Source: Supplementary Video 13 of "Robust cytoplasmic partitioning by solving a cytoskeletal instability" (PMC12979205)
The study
The authors combine theory, frog egg extract, and live zebrafish and Drosophila embryos to study how microtubule asters divide cytoplasm into compartments, with or without membranes between them, and how neighbouring asters interact.

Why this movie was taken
It shows three perturbations of asters in live early zebrafish embryos, as slides played one after another, each with its own title. Slide 1: oil droplet injected; cytochalasin B (blocks cytokinesis) and cycloheximide ('chx', blocks translation, arresting the cell cycle in interphase). Slide 2: microtubule-depolymerizing drug (from the methods, probably light-activated SbTubA4P), with the same two treatments. Slide 3: dynein inhibitor (p150-cc1, injected); the paper is inconsistent on whether this embryo was also interphase-arrested. Green: microtubules (probably EGFP-Doublecortin), spinning disk confocal. The first slide starts at 0.00 min and the last frame of slide 3 reads 25 min; these are separate clocks. Scale bar 100 µm in slides 1 and 3. The paper does not say what the bright round spots are.

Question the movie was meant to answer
How does the microtubule signal, and any boundaries within it, change over time under each perturbation, if at all?

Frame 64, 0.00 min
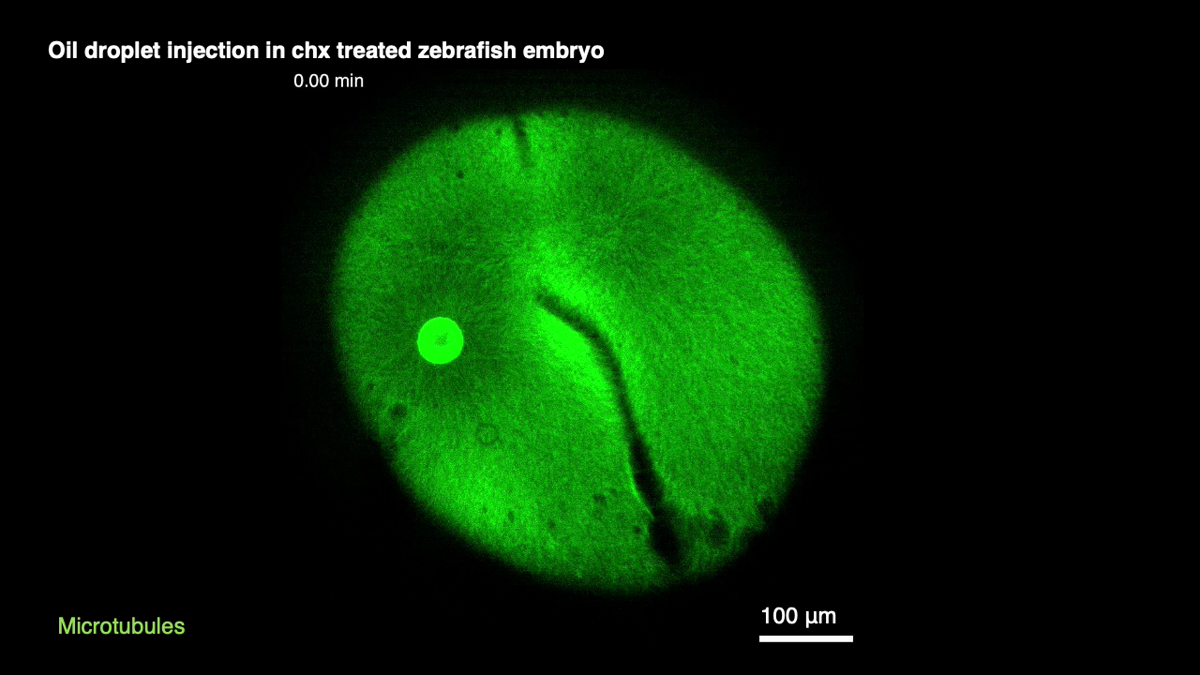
The blastodisc of an early zebrafish embryo, probably seen from the animal pole, is a large yolk-free cytoplasm that microtubule asters divide into territories. Normally, asters grow from centrosomes after mitosis, dynein pulls on them to move and centre them, and where neighbours meet, a microtubule-poor zone marks where the cleavage furrow will cut. Here cytochalasin B blocks that cut and cycloheximide holds the cycle in interphase, so the experiment can ask whether the boundary between asters persists without mitosis to reset it, and how an injected oil droplet affects it.

At the start, two large asters appear to share the disc: faint fibres radiate around a dimmer centre in each half and reach almost to the margin. A curved, microtubule-depleted boundary runs between them from one edge to mid-disc, with a short matching cleft at the opposite edge. Between the two, microtubule signal is continuous, so the partition is incomplete. Dense signal flanks the boundary's inner end, perhaps where microtubules accumulate near the interface. The wide, empty outer end could instead be a partial or regressing furrow, which this label alone cannot exclude. The bright sphere about 50 µm wide, near one aster's centre, may be the oil droplet, but its identity is not stated.

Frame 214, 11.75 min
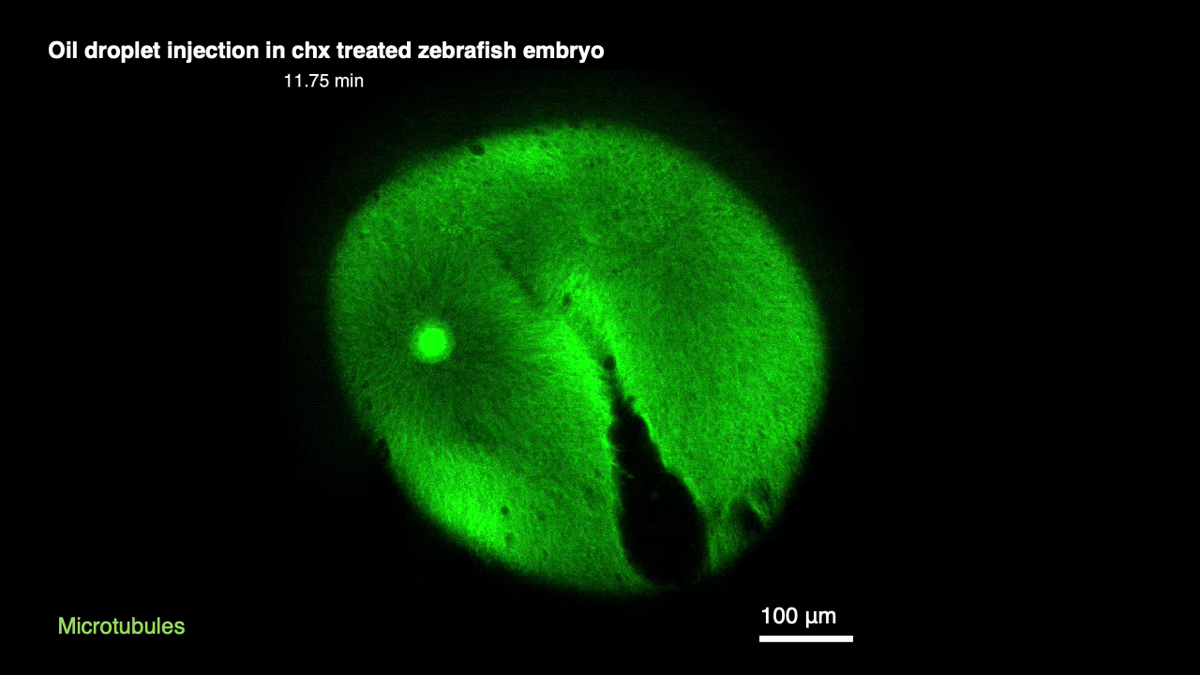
Without a new mitosis, the two asters hold their territories for nearly 12 minutes, as expected of interphase arrest, but the gap between them changes. Its inner part narrows and fills steadily, leaving a faint seam with a few dark vacuole-like spots, as if microtubules encroach from both sides. The short cleft at the opposite margin has gone by about 5 min. By the end, a thin microtubule-poor line extends past the old inner tip toward mid-disc. Over the same minutes the bright sphere's section shrinks from about 45 to 33 µm and blurs, so the optical plane is moving toward its cap; part of the filling and of the new line may be depth rather than invasion.

The outer part of the gap swells from about 25 to 85 µm, into a ragged-edged void. That looks less like a microtubule-poor zone than missing cytoplasm: probably a failed furrow gaping open without actin support, or yolk or unlabelled oil entering the plane. The sphere stays near its aster's centre, with fibres radiating around it.

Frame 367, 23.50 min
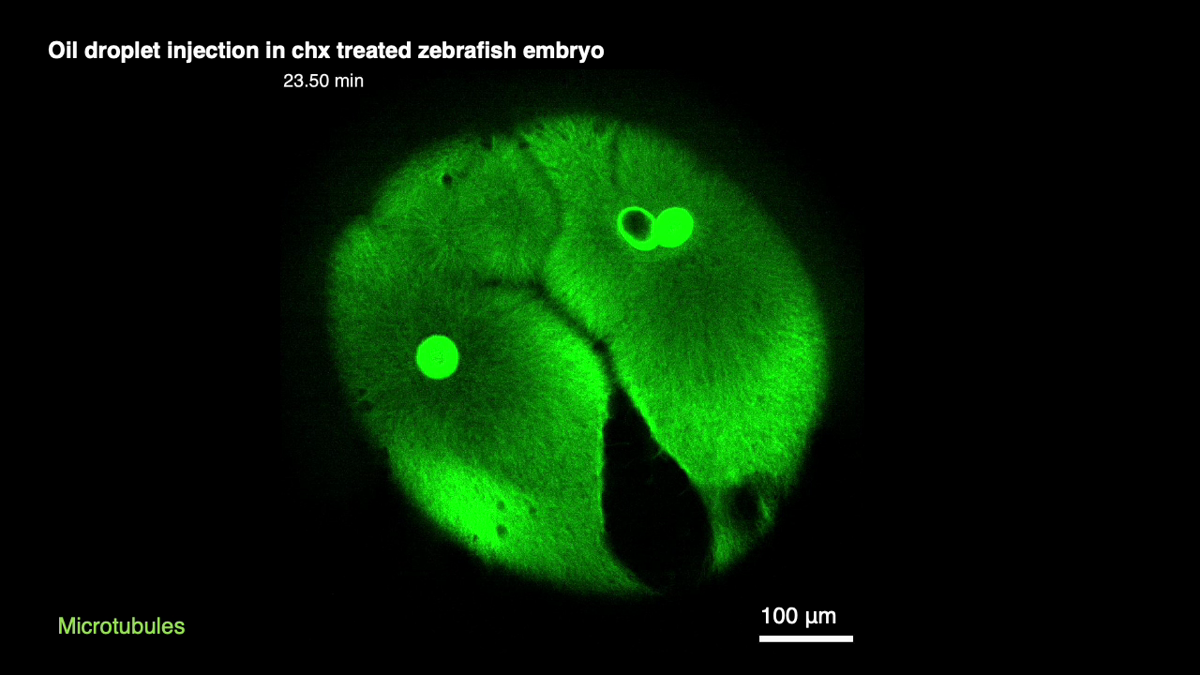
The cytoplasm appears to divide further without a cleavage furrow. The seam that had been filling sharpens into a microtubule-depleted line by about 16 min, with fibres meeting it from both sides. A second boundary emerges near the far margin at about 19 min and reaches the first at a three-way junction by 23.5 min, while the junction's third arm darkens. Together they partly enclose a smaller territory with its own radiating fibres, probably a third aster, and a short new line starts at the margin beside it. Asters probably exclude one another's microtubules where they meet. The extra aster could reflect centrosome duplication despite the arrest, or an aster rising into focus.

Focus does shift: the first sphere shrinks to a small cap by 14-19 min, then regains its starting section at 23.5 min. With the sphere cut at the same level as at 0 min, the longer boundary and third territory are still new, so depth alone does not easily explain them. Two touching bright spheres appear in the other large aster from 14 min, drift about 35 µm, and one becomes a dark-cored ring. Nuclei look dim with this label in the same study's undrugged embryos, so the bright spheres are more likely coated oil droplets. The void persists with smoother edges.

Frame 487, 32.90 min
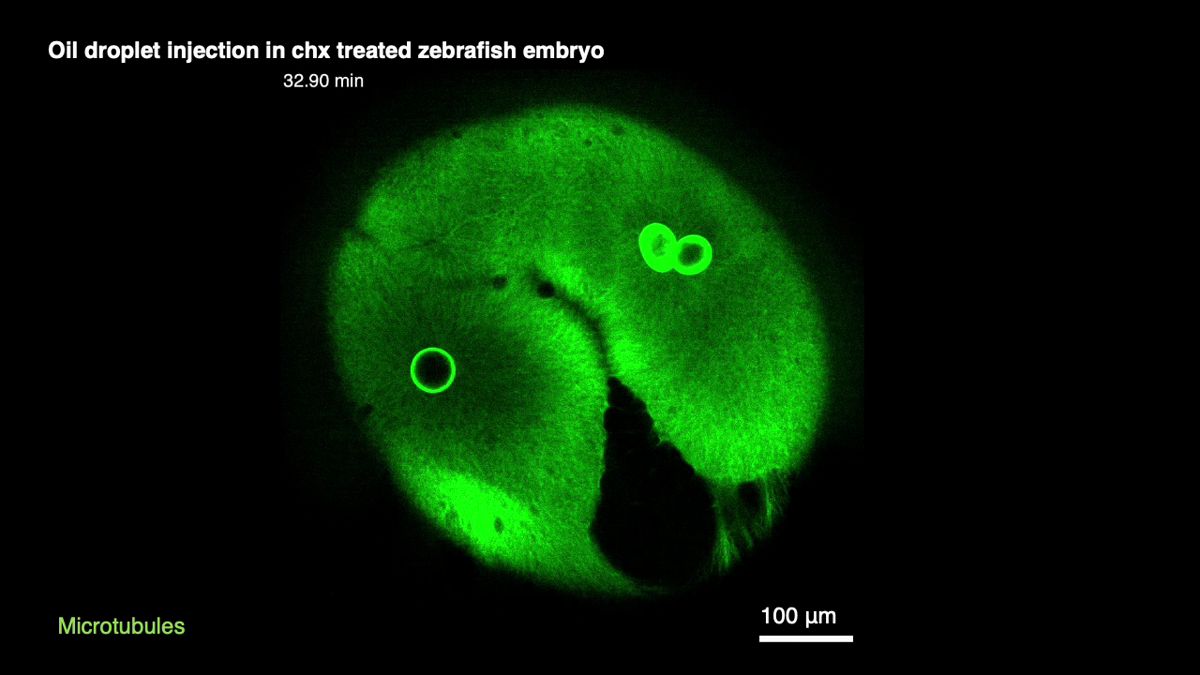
The youngest partitions fade while the oldest holds. The boundary beside the small third territory blurs by about 26 min and is gone by 28 min, and the neighbouring line, which had extended inward from the margin, then fades too. The third arm detaches from the main boundary at about 28 min and shortens, leaving fibres continuous across the former junction. Asters are probably invading one another, because interphase arrest lets microtubules keep growing with no mitosis to reset them. The droplet need not be the cause: in the same study's interphase-arrested embryo without oil (Supplementary Video 12), one young boundary fills within about 10 min while its neighbours stay dark past 40 min.

The optical plane also moves deeper. The lone sphere, 46-48 µm wide throughout, turns from a solid disc into a thin shell with a black core, as a droplet with a labelled coat would when cut nearer its middle; both of the pair become thick-walled rings and drift roughly 35 µm. Shallow boundaries may therefore have left focus, but the main boundary stays dark in the same view, still flanked by dense microtubules. The void widens slightly and its edge becomes scalloped, perhaps against yolk globules or droplets.

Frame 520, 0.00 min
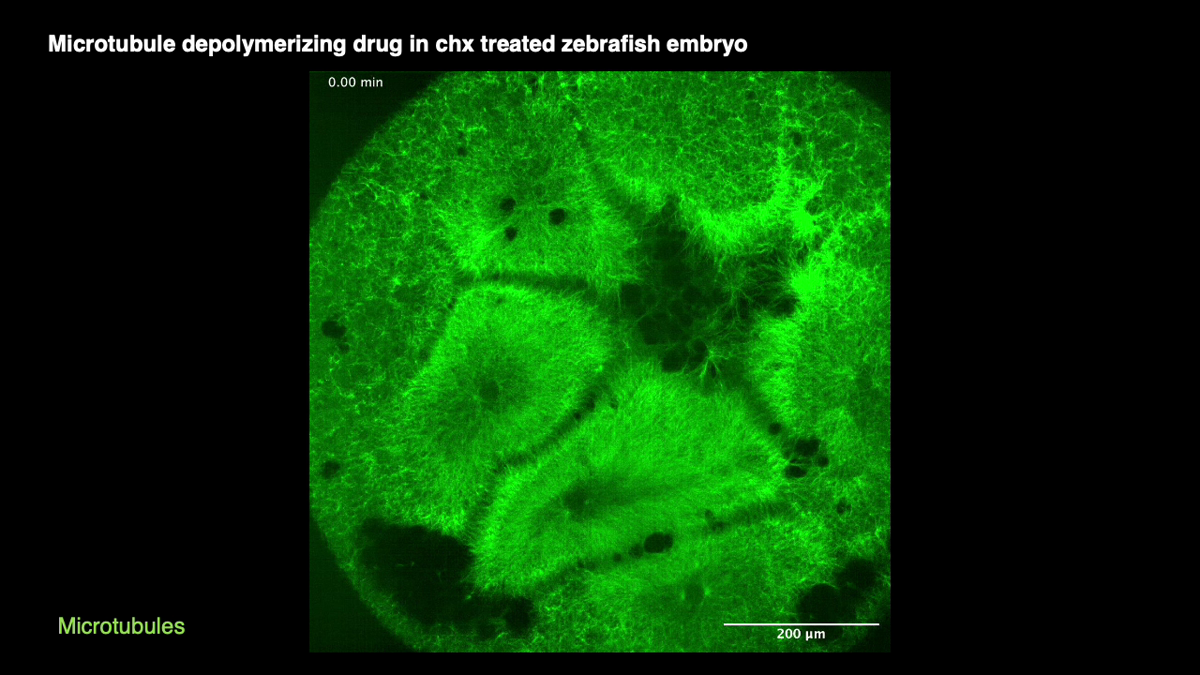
This is a different embryo, so nothing here continues from the droplet embryo. Its cytoplasm is already split among several interphase asters. At least three territories, roughly 250–400 µm across, have fibres radiating from a small dim centre, probably the nucleus and centrosomes. Narrow microtubule-poor bands separate them, with dense fibre ends facing each other across the gaps. With cytochalasin present, these bands are probably aster interfaces rather than finished cell borders, though this label cannot show membrane.

Order is not uniform. Between the asters lies a sparse region packed with round dark inclusions, probably yolk globules, threaded by fine fibres and a few small star-like clusters, and bordered by very dense microtubules. Toward the margin the array becomes a disordered mesh, perhaps a more cortical layer or microtubules nucleated away from centrosomes.

Microtubules remain abundant, so depolymerization is not yet evident. The test is whether partial loss widens the gaps, keeps neighbours from invading, or dissolves the partition.

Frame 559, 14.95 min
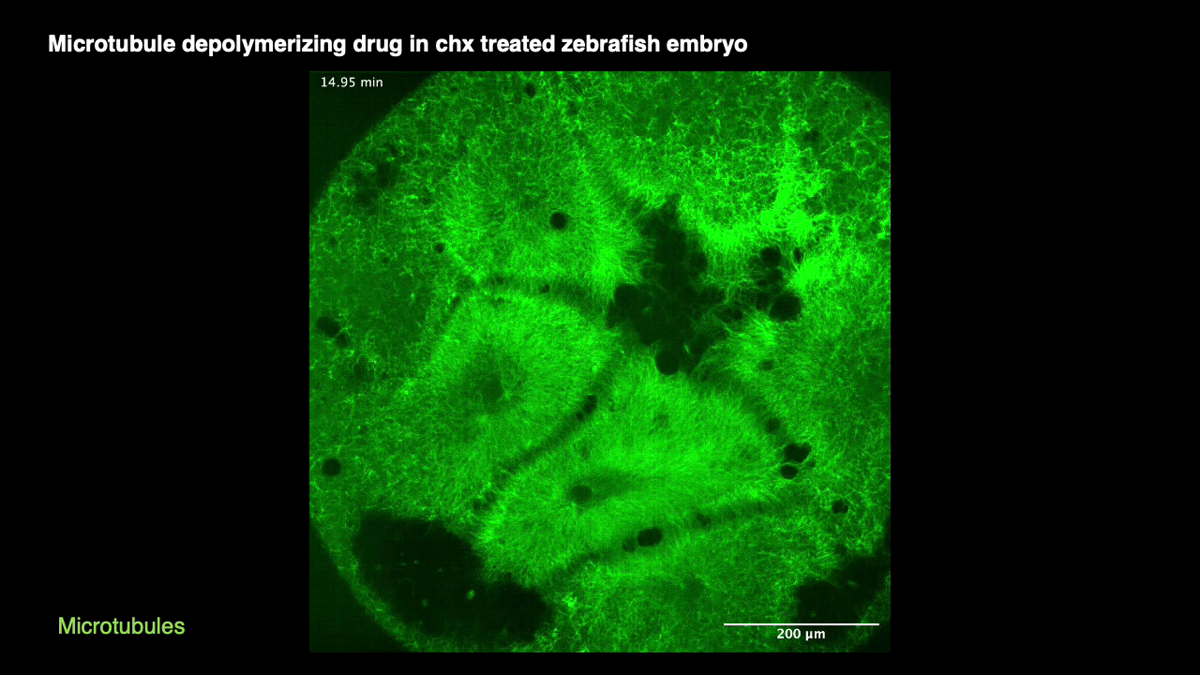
The aster partition largely holds for 15 minutes, so any depolymerization so far is too weak or too local to dismantle it. The two central asters keep dense radial arrays around their dim centres, and the main microtubule-poor bands between them and their neighbours stay open with almost unchanged depth. Steady growth and shrinkage of plus ends at the interface probably maintains these gaps.

Microtubules are lost mainly where they were already sparse. The star-like cluster beside the inclusion-filled region shrinks over the first 5–7 min, and most fine fibres threading the inclusions follow, leaving a darker patch. The dense edge of the aster flanking it thins too. Sparse, poorly anchored microtubules may be most drug-sensitive, but inclusions appearing and vanishing elsewhere suggest focus drift contributes. The large void at the margin widens by about 40%, so cytoplasm is also withdrawing from there, or yolk is entering the plane.

Some weaker boundaries blur: the outer flank of one central aster fades into the marginal mesh, and the band between the central asters fills in near the large void. Local invasion is therefore possible, without wholesale merging.

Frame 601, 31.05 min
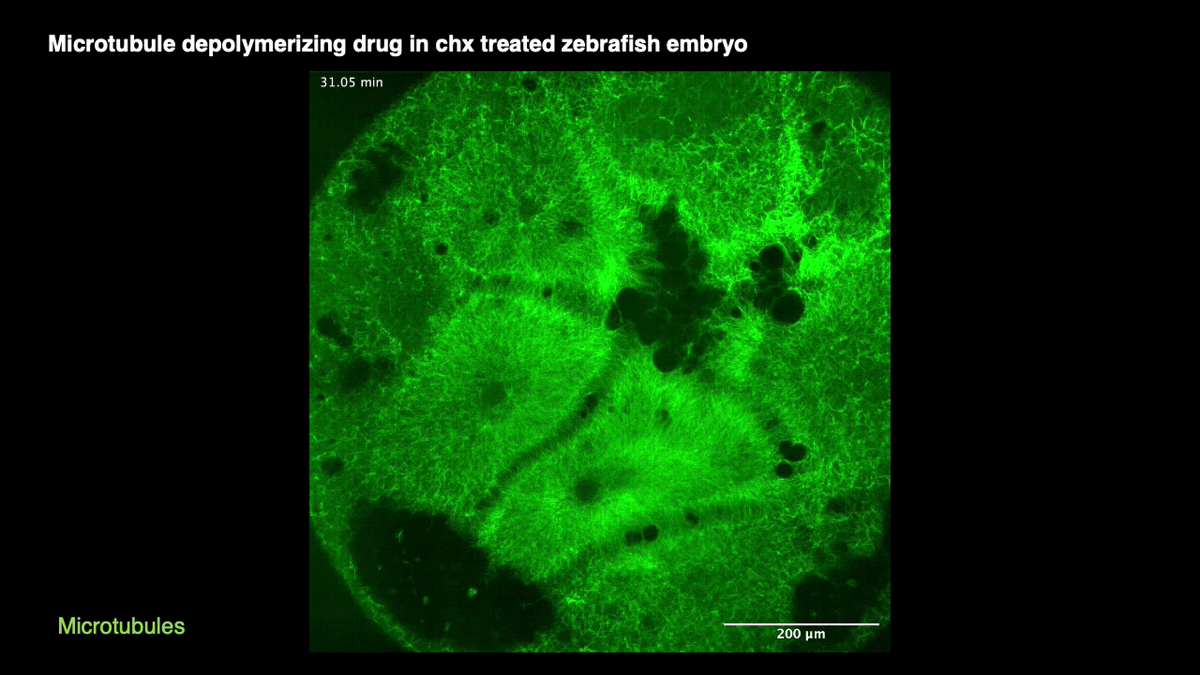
The partition still survives at half an hour: the two central asters keep facing each other across an open microtubule-poor band, with no sign of one taking over the other. Their shared interface near the large void, where I noted filling earlier, has not closed further.

Weaker interfaces are giving way slowly. The band flanking the lower central aster on the side of the inclusion-filled region fills with microtubules after about 23 min, and the upper band becomes fainter toward its outer end. Microtubules are probably interdigitating there, since interphase arrest gives them time to invade. The drug need not be responsible: in the same study's undrugged arrested embryo (Supplementary Video 12), one young boundary also fills, though within about 10 min, while others stay dark past 40 min.

The dense network beyond the inclusions also thins, leaving sparse patches and a coarser mesh, so some microtubule loss is plausible, although bleaching or focus drift could contribute. The dark streak beside the lower aster's centre gradually fills, leaving a compact round centre, probably the nucleus. In a sparse territory flanking the upper central aster, a thin ring about 30 µm wide appears by 23 min, probably microtubules around that territory's own nucleus.

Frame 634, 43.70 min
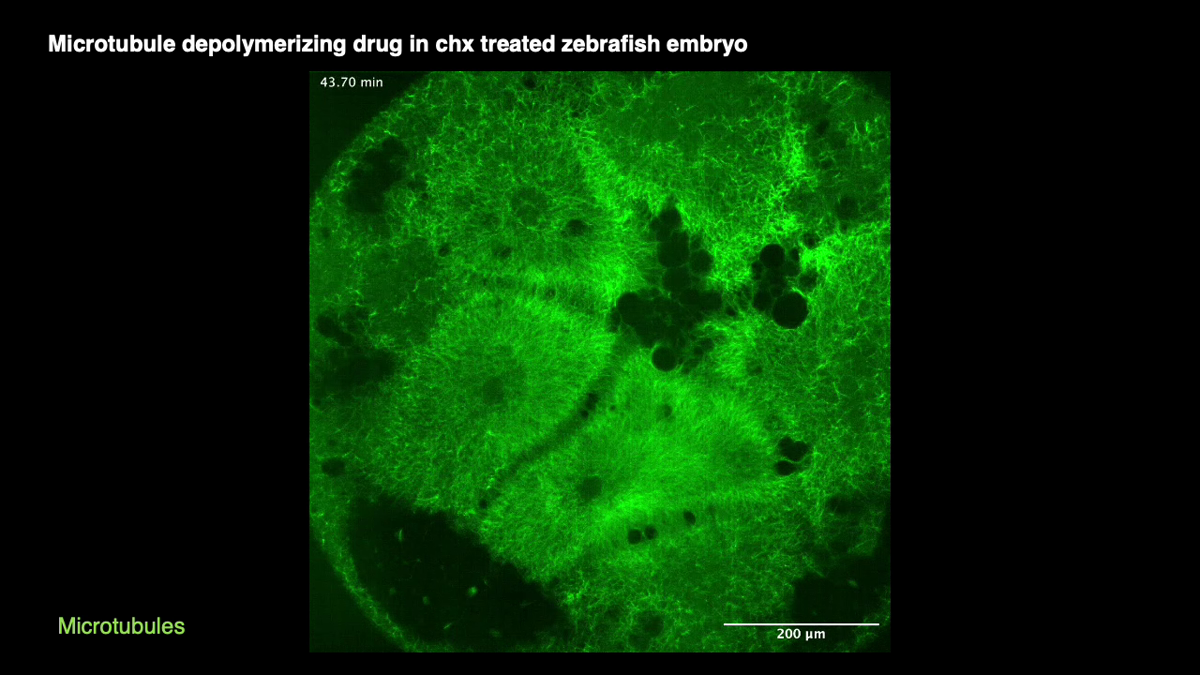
The asters are slowly losing their separation without collapsing, so this looks like boundary failure by invasion rather than wholesale depolymerization. The upper band, clear and dark at 31 min, gradually fills until fine fibres cross much of it, leaving a shallow seam. The band below the lower central aster also fades, especially toward its outer end, leaving mainly the dark inclusions that lay along it. The interface between the two central asters is the most persistent: it weakens near the large void, but its middle stays as dark as at the start between dense fibre ends.

Both central asters keep radial arrays and compact dim centres, consistent with continued interphase. If the drug is active here, enough microtubules remain to grow into neighbouring territory, so it has not prevented invasion. The signal dims modestly overall, which could reflect slow microtubule loss or bleaching. In the sparse territory flanking the upper aster, the probable nucleus, a smooth disc 30–35 µm wide with a microtubule rim, begins to shift toward that aster from about 38 min, an early sign that the stronger array may be drawing in its neighbour's contents.

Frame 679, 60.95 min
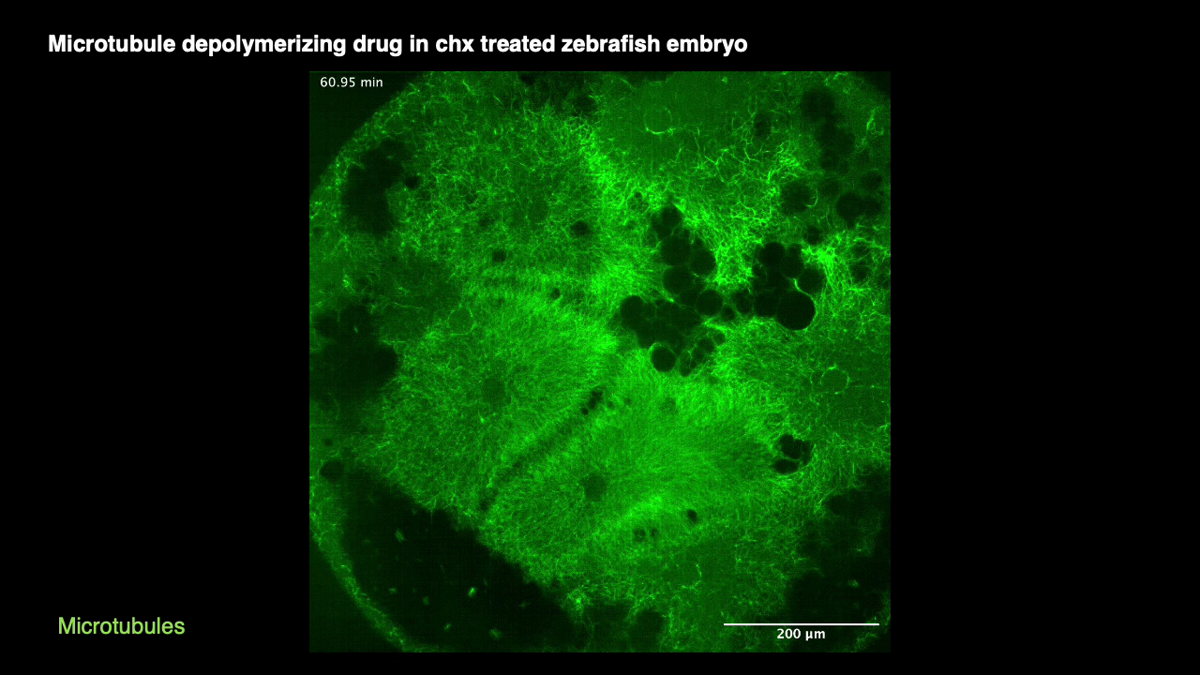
The upper central aster is taking in a neighbour's contents as its outer boundary fails. A smooth disc about 34 µm wide with a microtubule rim, probably the nucleus of the sparse territory beside it, moves roughly 57 µm toward that aster from 44 to 61 min, about 3 µm/min, and crosses into its dense array. Dynein carrying the nucleus along microtubules toward the stronger aster's centre would explain this; the nuclear identity and the motor remain guesses.

The last clear partition is eroding from its ends. Between the two central asters, the band's inner end at the inclusion cluster is bridged by microtubules, while most of its length stays as dark as before. The upper band is reduced to a faint seam crossed by fibres, and the band below the lower aster has nearly vanished. Both central asters still radiate from dim centres.

Outside them, patches become diffuse haze from about 50 min, probably unpolymerized or unbound label, with isolated curved filaments and similar rimmed discs below the lower aster and beyond the inclusions. This fits a drug that depletes sparse networks, or territories losing their array to a stronger neighbour. The marginal void has about doubled since 0 min, and more globules enter view.

